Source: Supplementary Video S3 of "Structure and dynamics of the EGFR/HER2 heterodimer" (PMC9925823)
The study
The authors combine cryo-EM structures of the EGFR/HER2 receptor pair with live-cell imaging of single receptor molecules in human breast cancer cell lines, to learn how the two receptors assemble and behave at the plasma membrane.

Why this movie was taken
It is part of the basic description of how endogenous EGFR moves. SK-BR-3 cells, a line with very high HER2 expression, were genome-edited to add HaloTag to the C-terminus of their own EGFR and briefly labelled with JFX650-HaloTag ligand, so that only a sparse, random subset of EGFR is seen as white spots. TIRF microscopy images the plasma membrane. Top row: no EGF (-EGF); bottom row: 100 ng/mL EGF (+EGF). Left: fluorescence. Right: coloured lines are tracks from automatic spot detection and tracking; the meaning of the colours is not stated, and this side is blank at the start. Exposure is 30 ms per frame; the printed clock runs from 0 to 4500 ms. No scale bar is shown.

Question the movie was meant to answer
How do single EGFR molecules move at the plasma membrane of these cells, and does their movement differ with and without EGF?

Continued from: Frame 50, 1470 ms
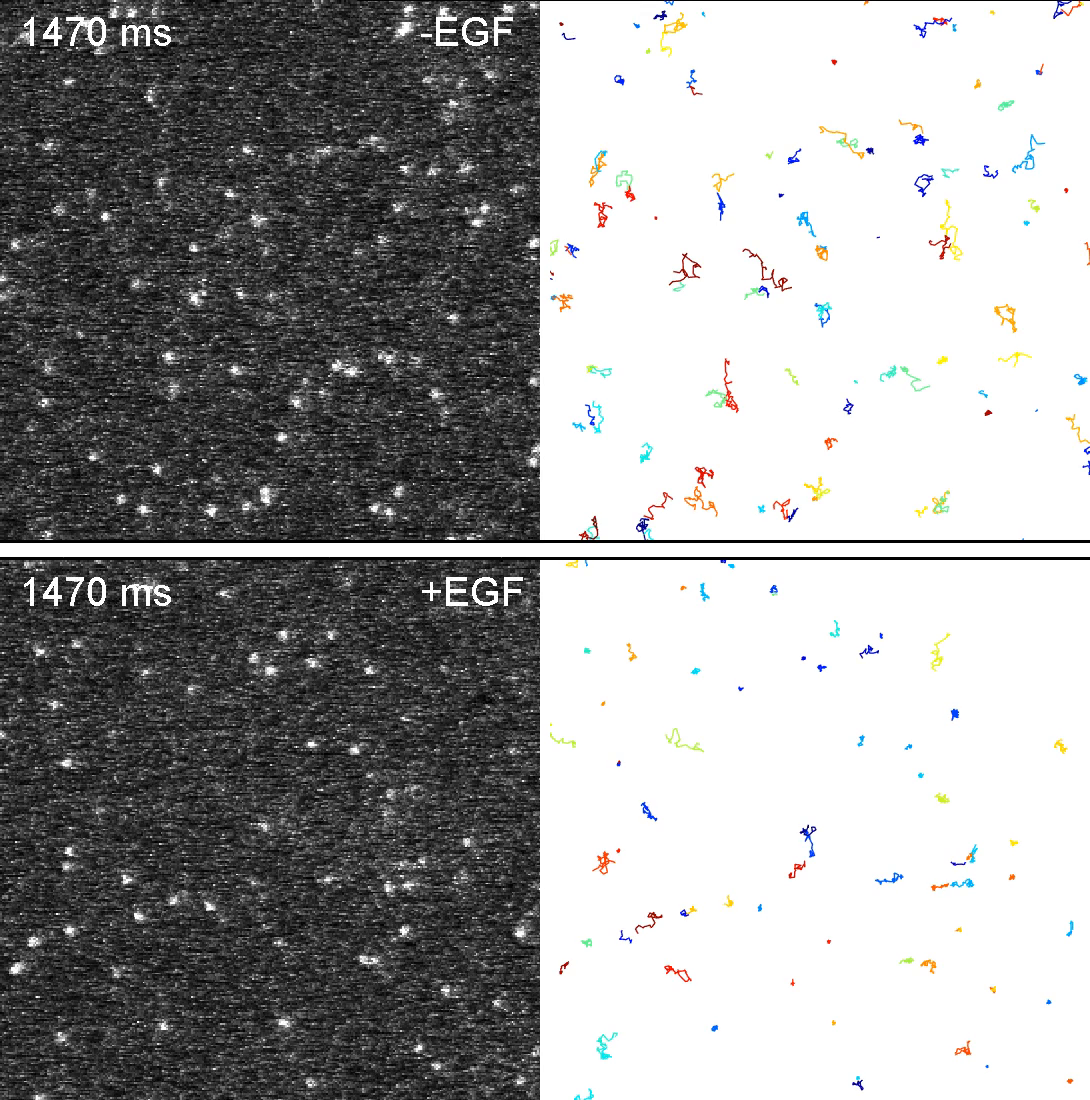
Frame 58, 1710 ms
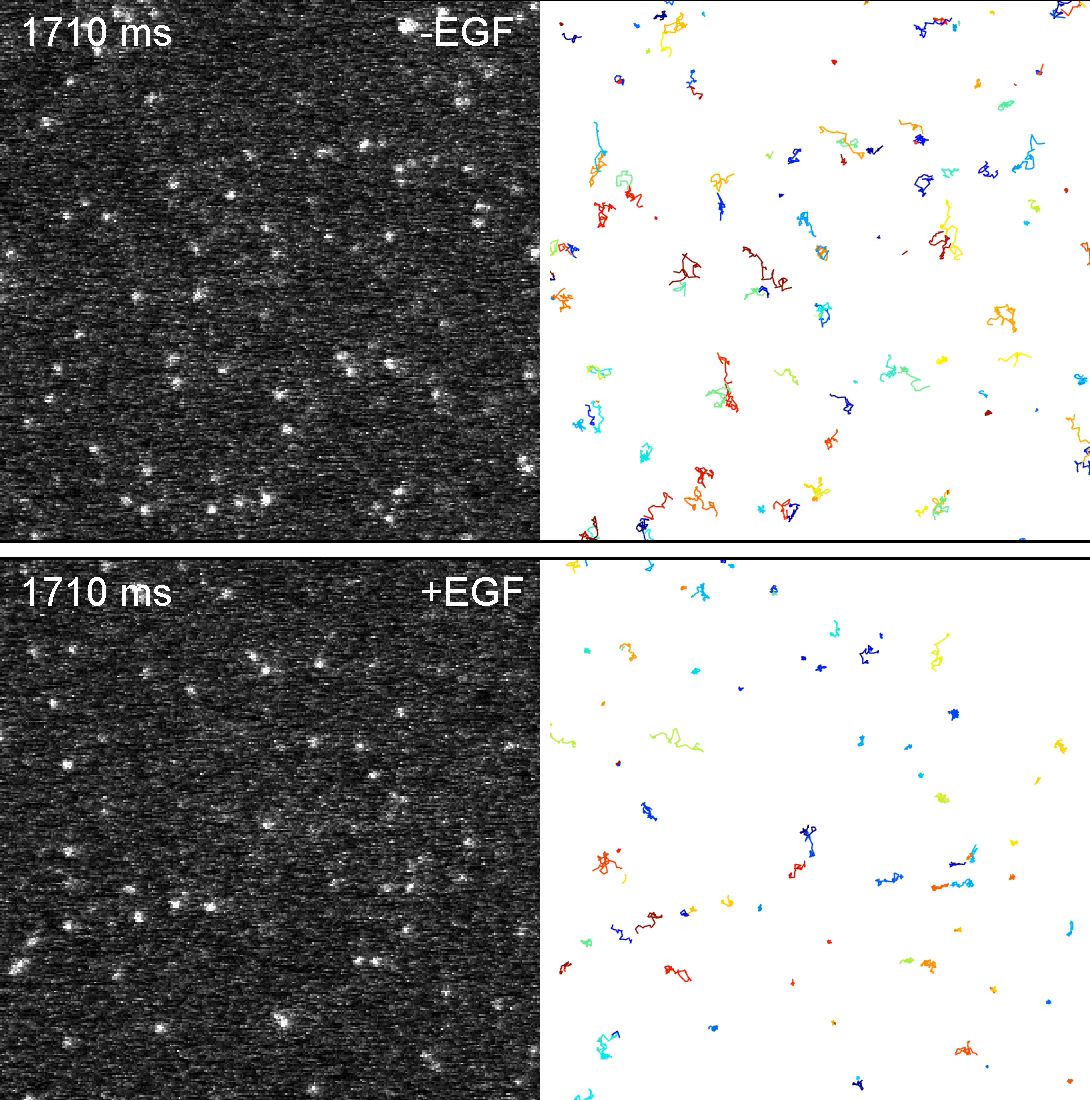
EGFR without EGF switches between wandering and lingering. Near the cell's left side, one receptor leaves its tangle in a nearly straight run, mostly completed by about 1620 ms, then barely advances. Chance diffusion or escape from a loose cortical corral could produce this. Several receptors along the lower edge still hold position, extending ligand-independent confinement beyond 400 ms.

The mid-cell pair without EGF separates further until about 1620 ms, then draws close again by 1680 ms. This fits two receptors sharing a small membrane compartment better than a stable dimer, though chance re-encounters remain possible.

With EGF, the mid-cell row remains nearly in place while a few receptors, including one higher in the cell, lengthen their wandering paths, so confinement stays selective. Two held receptors near the top no longer show signal. Bleaching or blinking is the simplest explanation; endocytosis could also remove EGFR from the TIRF layer, but nothing here shows it.

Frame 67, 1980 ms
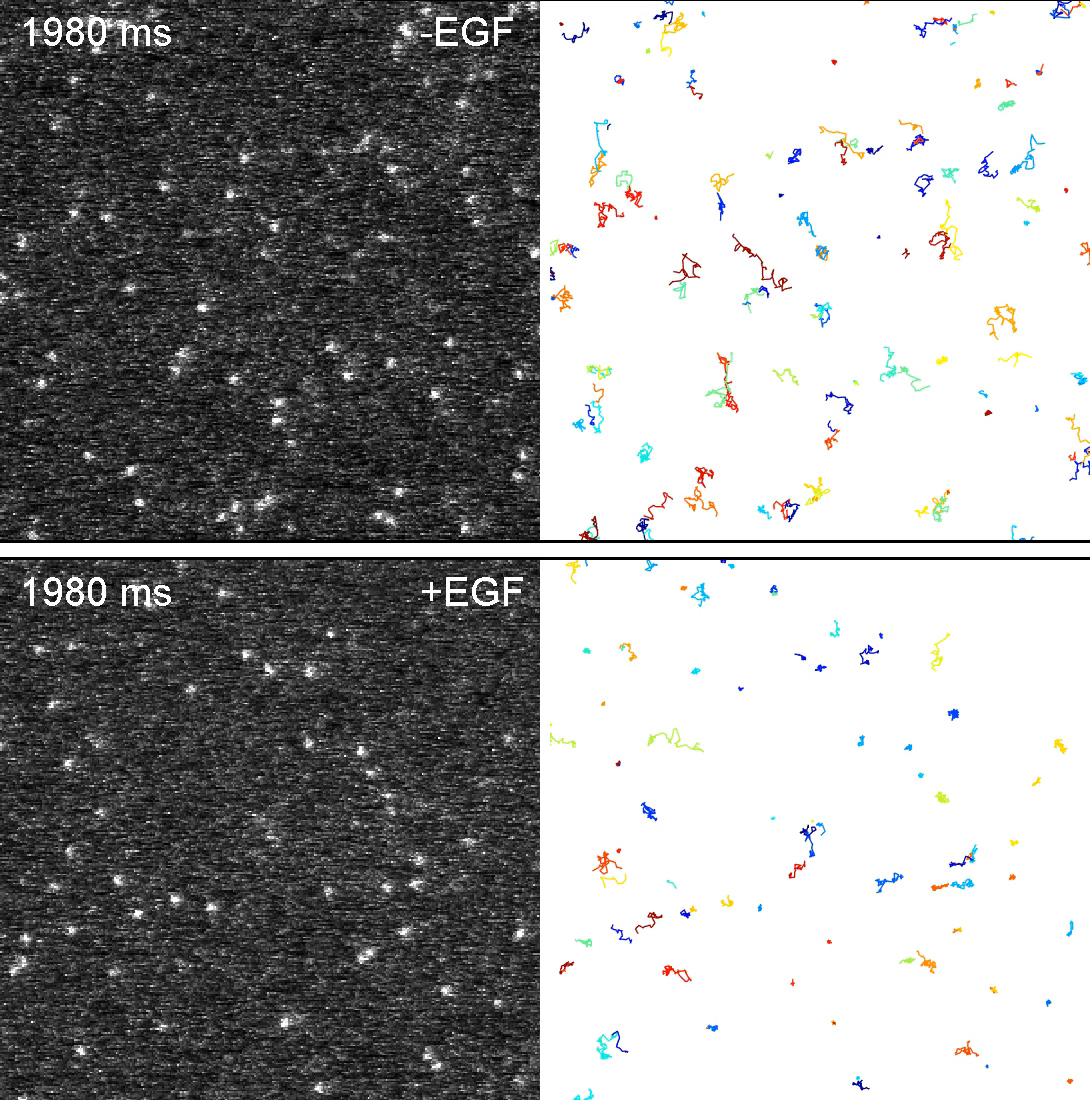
Without EGF, EGFR neighbours keep meeting and parting. Left of mid-cell, two receptors that were separate at 1710 ms blend into one bright patch by 1800 ms, still look like one at 1860 ms, stretch apart at 1890 ms and resolve by 1920 ms. A short-lived dimer could last this long, but so could overlap within a small shared compartment. Nearer the centre, one close pair gradually spreads apart while two receptors below it close roughly half their gap without blending. Approach and separation in the same membrane favour independent diffusion over a shared drift. Another receptor lengthens its path well beyond its earlier tangle.

With EGF, the mid-cell row again hardly moves, so its holding now spans well over a second. Confinement still has exceptions: a receptor low on the cell's left side leaves its compact path, its signal following the track. Beyond the row, two neighbouring receptors have drawn together into an elongated patch, so even under EGF receptors can still re-encounter one another; binding remains unproven.

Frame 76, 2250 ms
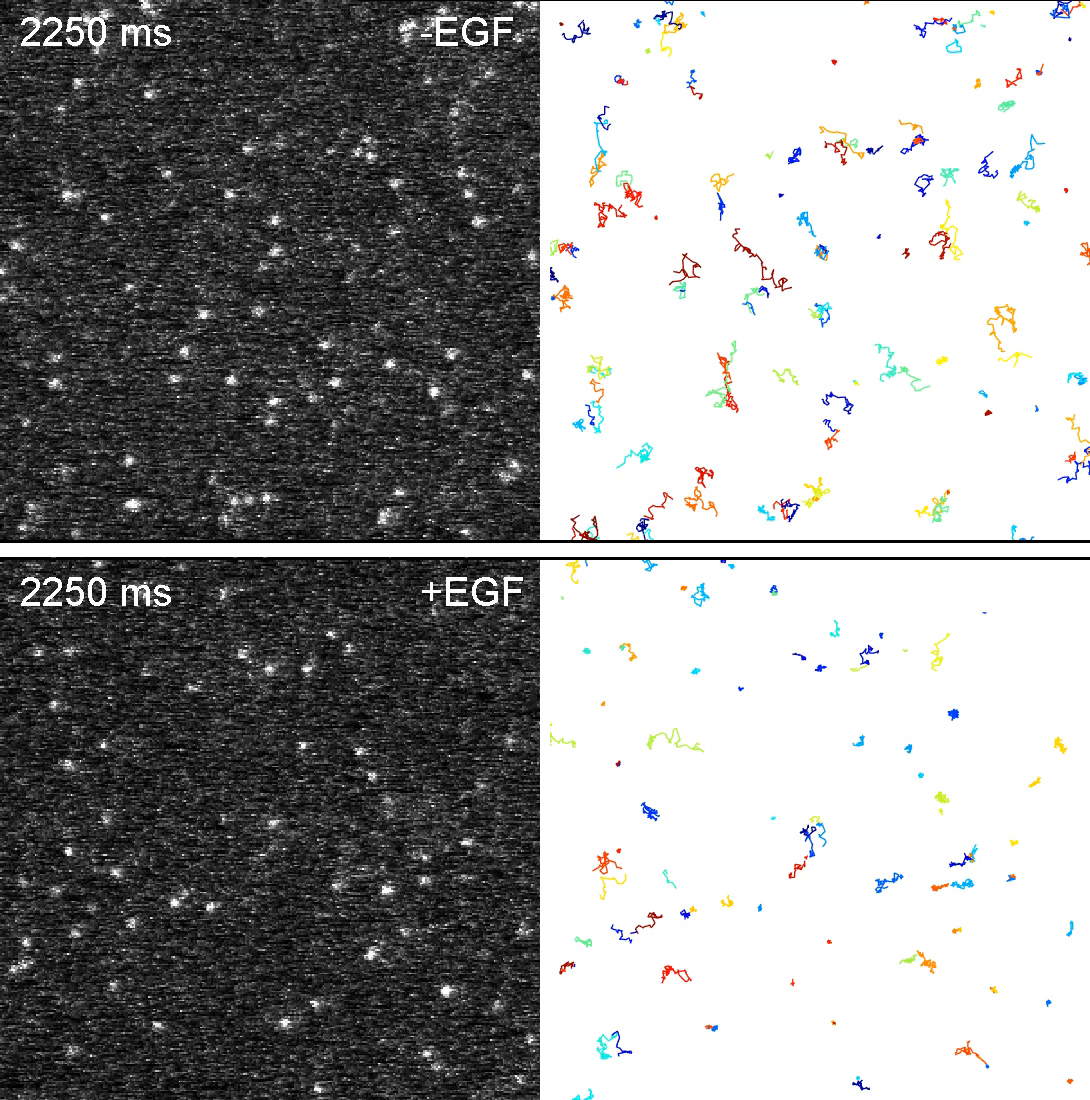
EGFR with EGF stays predominantly held, but a held receptor can still slide. In the mid-cell row, two receptors remain fixed while the outer left one drifts by more than one spot width, mostly between about 2040 and 2250 ms, with only a slight dimming. A loose anchor or a slightly larger confining area would allow this; slow free diffusion cannot be excluded. Near the top, a spot appears beside a held receptor by about 2160 ms and remains there. Dye recovery from blinking is likely, though delivery of a receptor to the membrane cannot be excluded.

Beyond the row, the two receptors that had drawn together under EGF stay unresolved for this whole 270 ms. That is compatible with an EGFR assembly or with two receptors held at one site, and binding is still unproven.

Without EGF, the pair left of mid-cell moves further apart, so its earlier overlap was transient. The close pair nearer the centre stays close but resolved. Other receptors open new loops near the top and lower-left edge, while several mid-cell receptors barely shift, so mobility remains mixed.

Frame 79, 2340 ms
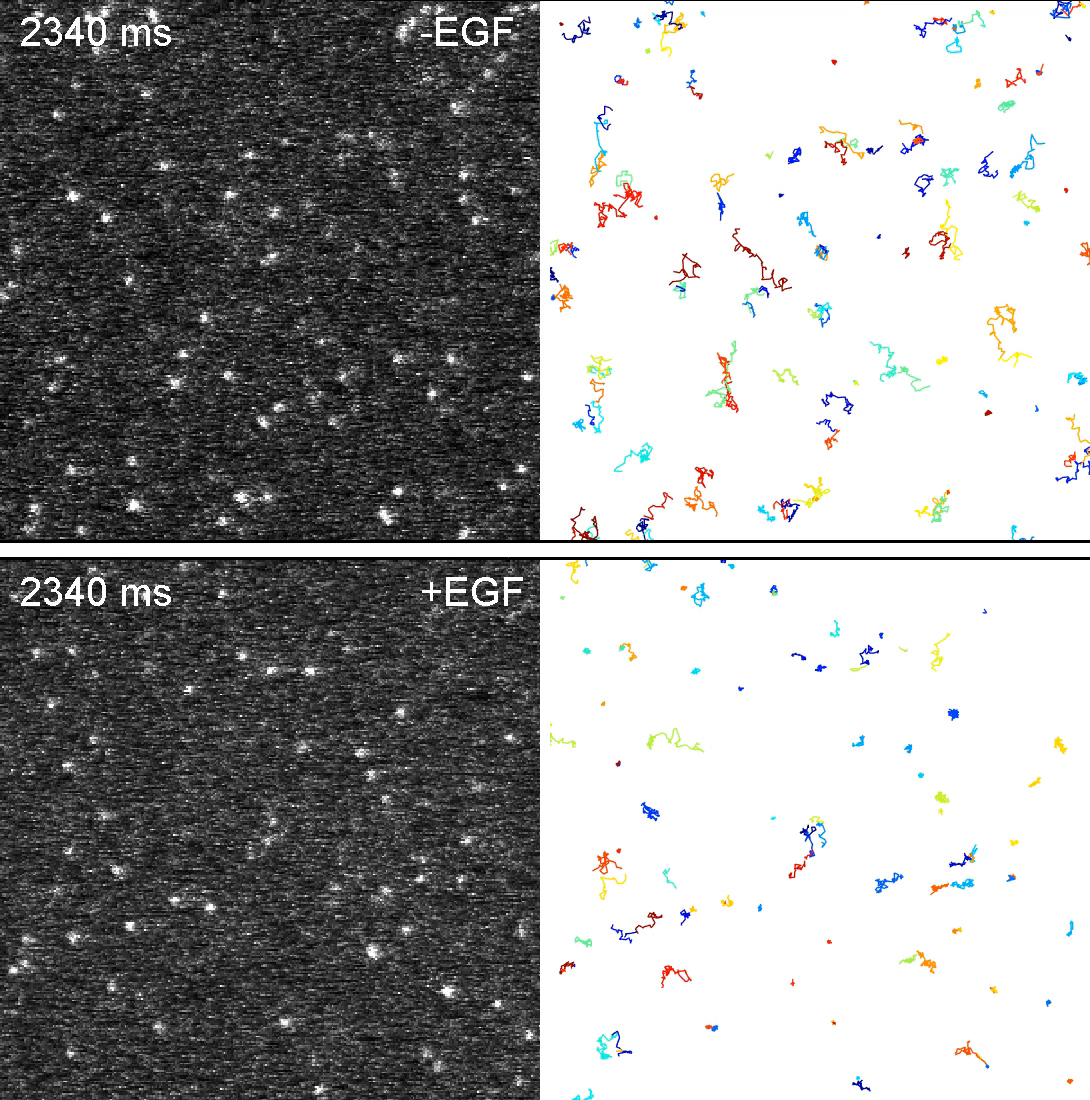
Over these 90 ms, EGFR without EGF keeps bringing neighbours within contact range. Near the upper left, one receptor's track reaches its neighbour's tangle, where two adjoining signals now look like one compact spot. Near the lower edge, another leaves its tangle toward a crowded group, and right of mid-cell a looping receptor runs to a neighbour's path. Ordinary diffusion could produce such meetings, so none of them yet shows dimerization.

With EGF, most EGFR barely moves, and the mid-cell row stays in place while its brightness fluctuates, as expected from blinking or noise. The unresolved pair beyond the row lengthens into two lobes at about 2280–2310 ms, then looks compact again. If real, this favours two receptors moving slightly within one holding site over a tight, fixed complex.

Nearer the cell centre, faint, smeared signals and a track extending toward its neighbours suggest a more mobile minority persists under EGF.

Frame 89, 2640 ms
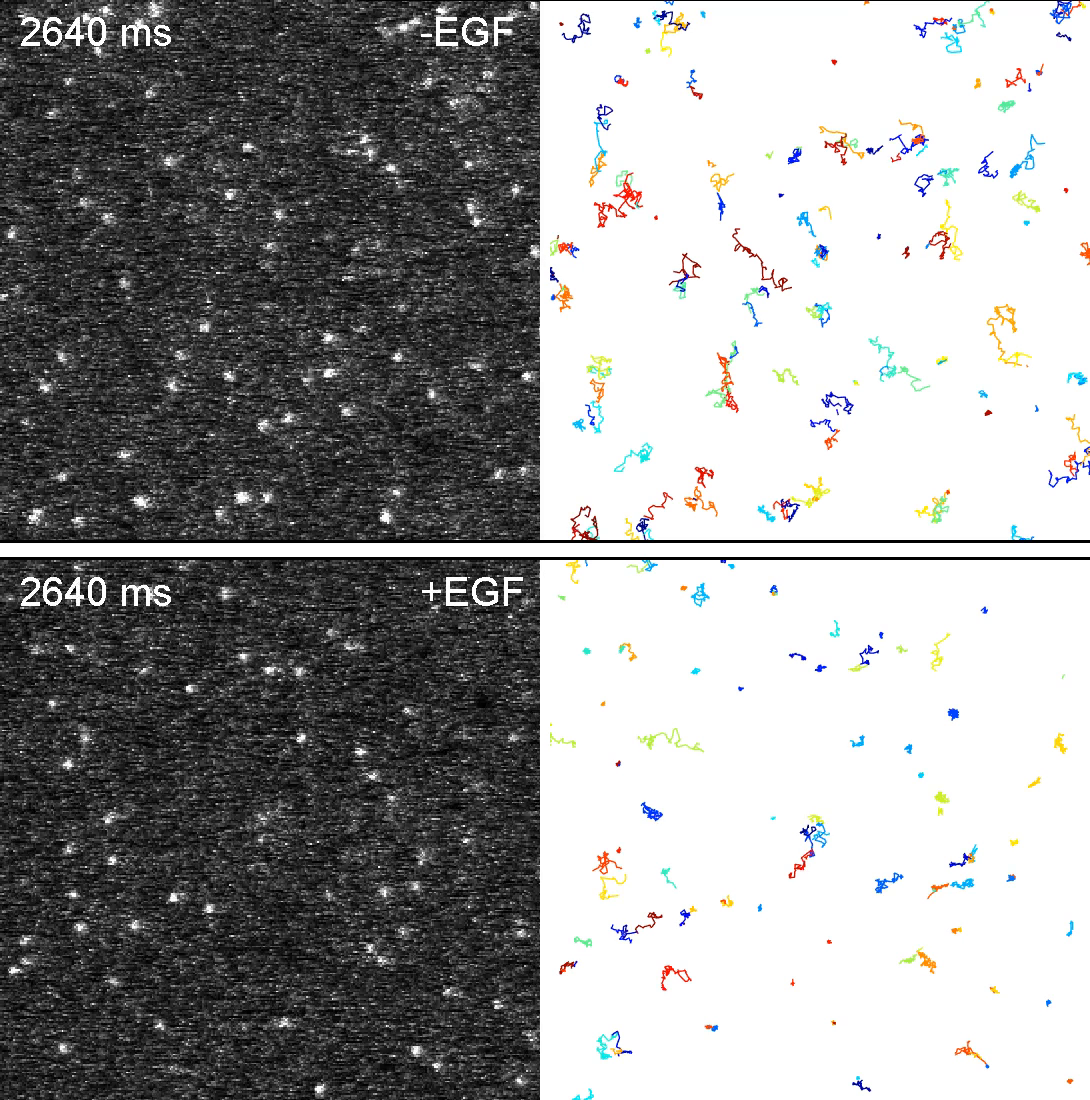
EGFR with EGF still sits mostly in place, and its close associations look loose rather than locked. The unresolved pair beyond the mid-cell row elongates again by 2430 ms, spreads into adjacent spots by 2550 ms and has not re-formed one compact signal at 2640 ms. With its earlier split and rejoining, this favours receptors jostling within a shared holding site over a stable dimer of these two labelled molecules; either could still be paired with unlabelled EGFR or HER2. Near the top, one receptor shifts toward its held neighbour between about 2490 and 2550 ms, then stays close without blending, while its track lengthens. That resembles a hop between confined positions, although ordinary diffusion could do the same. The mid-cell row barely moves.

Without EGF, receptors mainly deepen existing tangles. A few tracks extend, including those near the upper right and right edge. A lower mid-cell pair opens by about two thirds until 2550 ms, then partly closes again by 2640 ms, so even a widening gap need not be a lasting separation. Two bright neighbours near the lower edge hold position for the full 300 ms, so confinement again occurs without added ligand.

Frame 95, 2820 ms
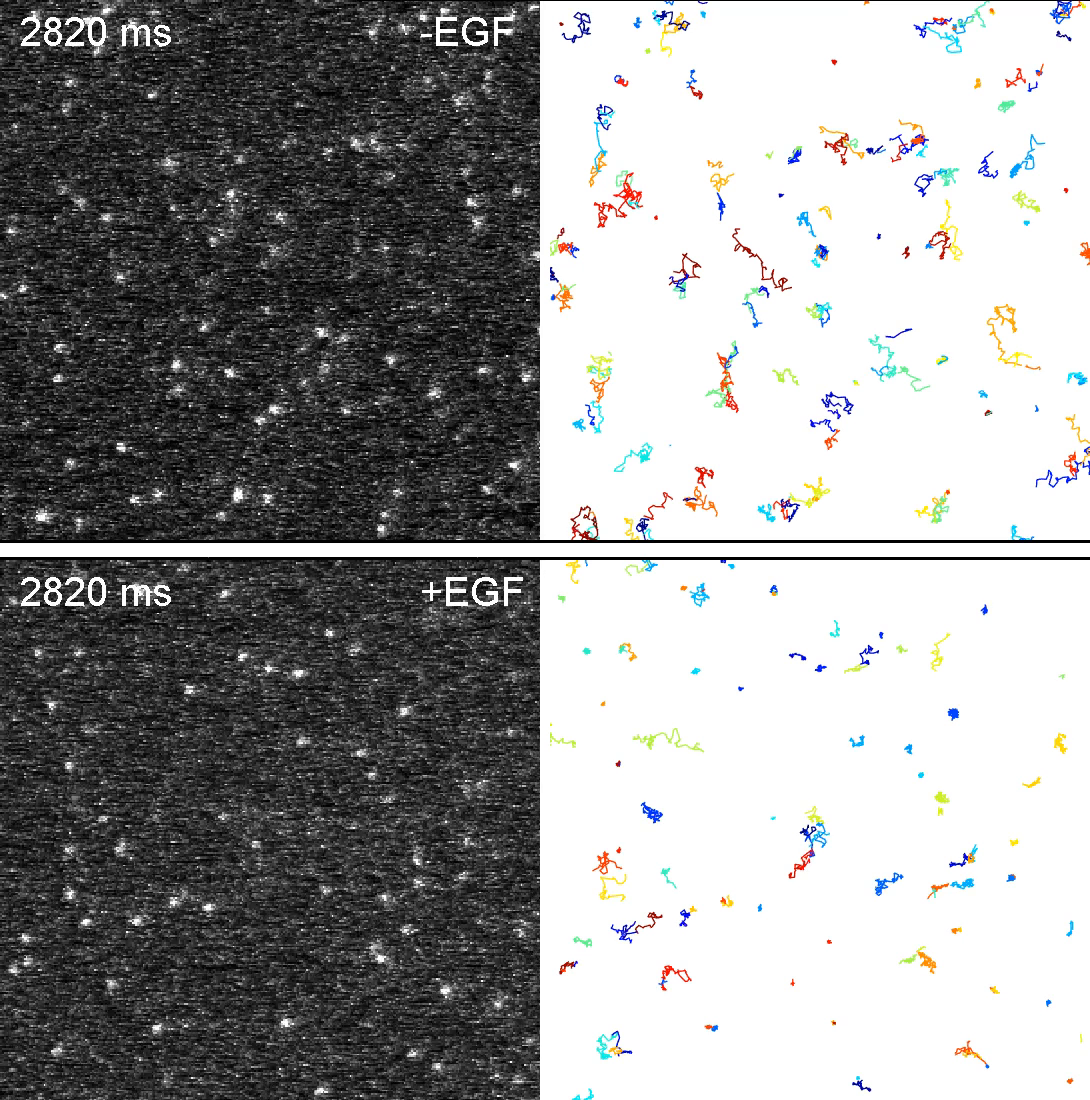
EGFR without EGF keeps meeting and parting on a scale of tens of milliseconds. Near the lower edge, a bright compact EGFR signal resolves into two by 2700 ms, and these spread steadily apart through 2820 ms. They could be a dimer coming apart or two overlapping receptors; the widening gap shows at least that they no longer travel together. Just beyond them, a third receptor moves a little closer to one of the two long-held neighbours by about 2700 ms, then backs off to its starting distance by 2820 ms without ever merging, so this was a near pass and not capture.

Right of mid-cell, a newly tracked receptor makes a nearly straight run toward another receptor beside an existing tangle; the two blend briefly at about 2760 ms and look separate again by 2820 ms. So brief a contact fits a near pass or fleeting binding.

With EGF, the mid-cell row and several receptors near the top barely move. The loose pair beyond the row is nearly joined again, consistent with a shared holding site.

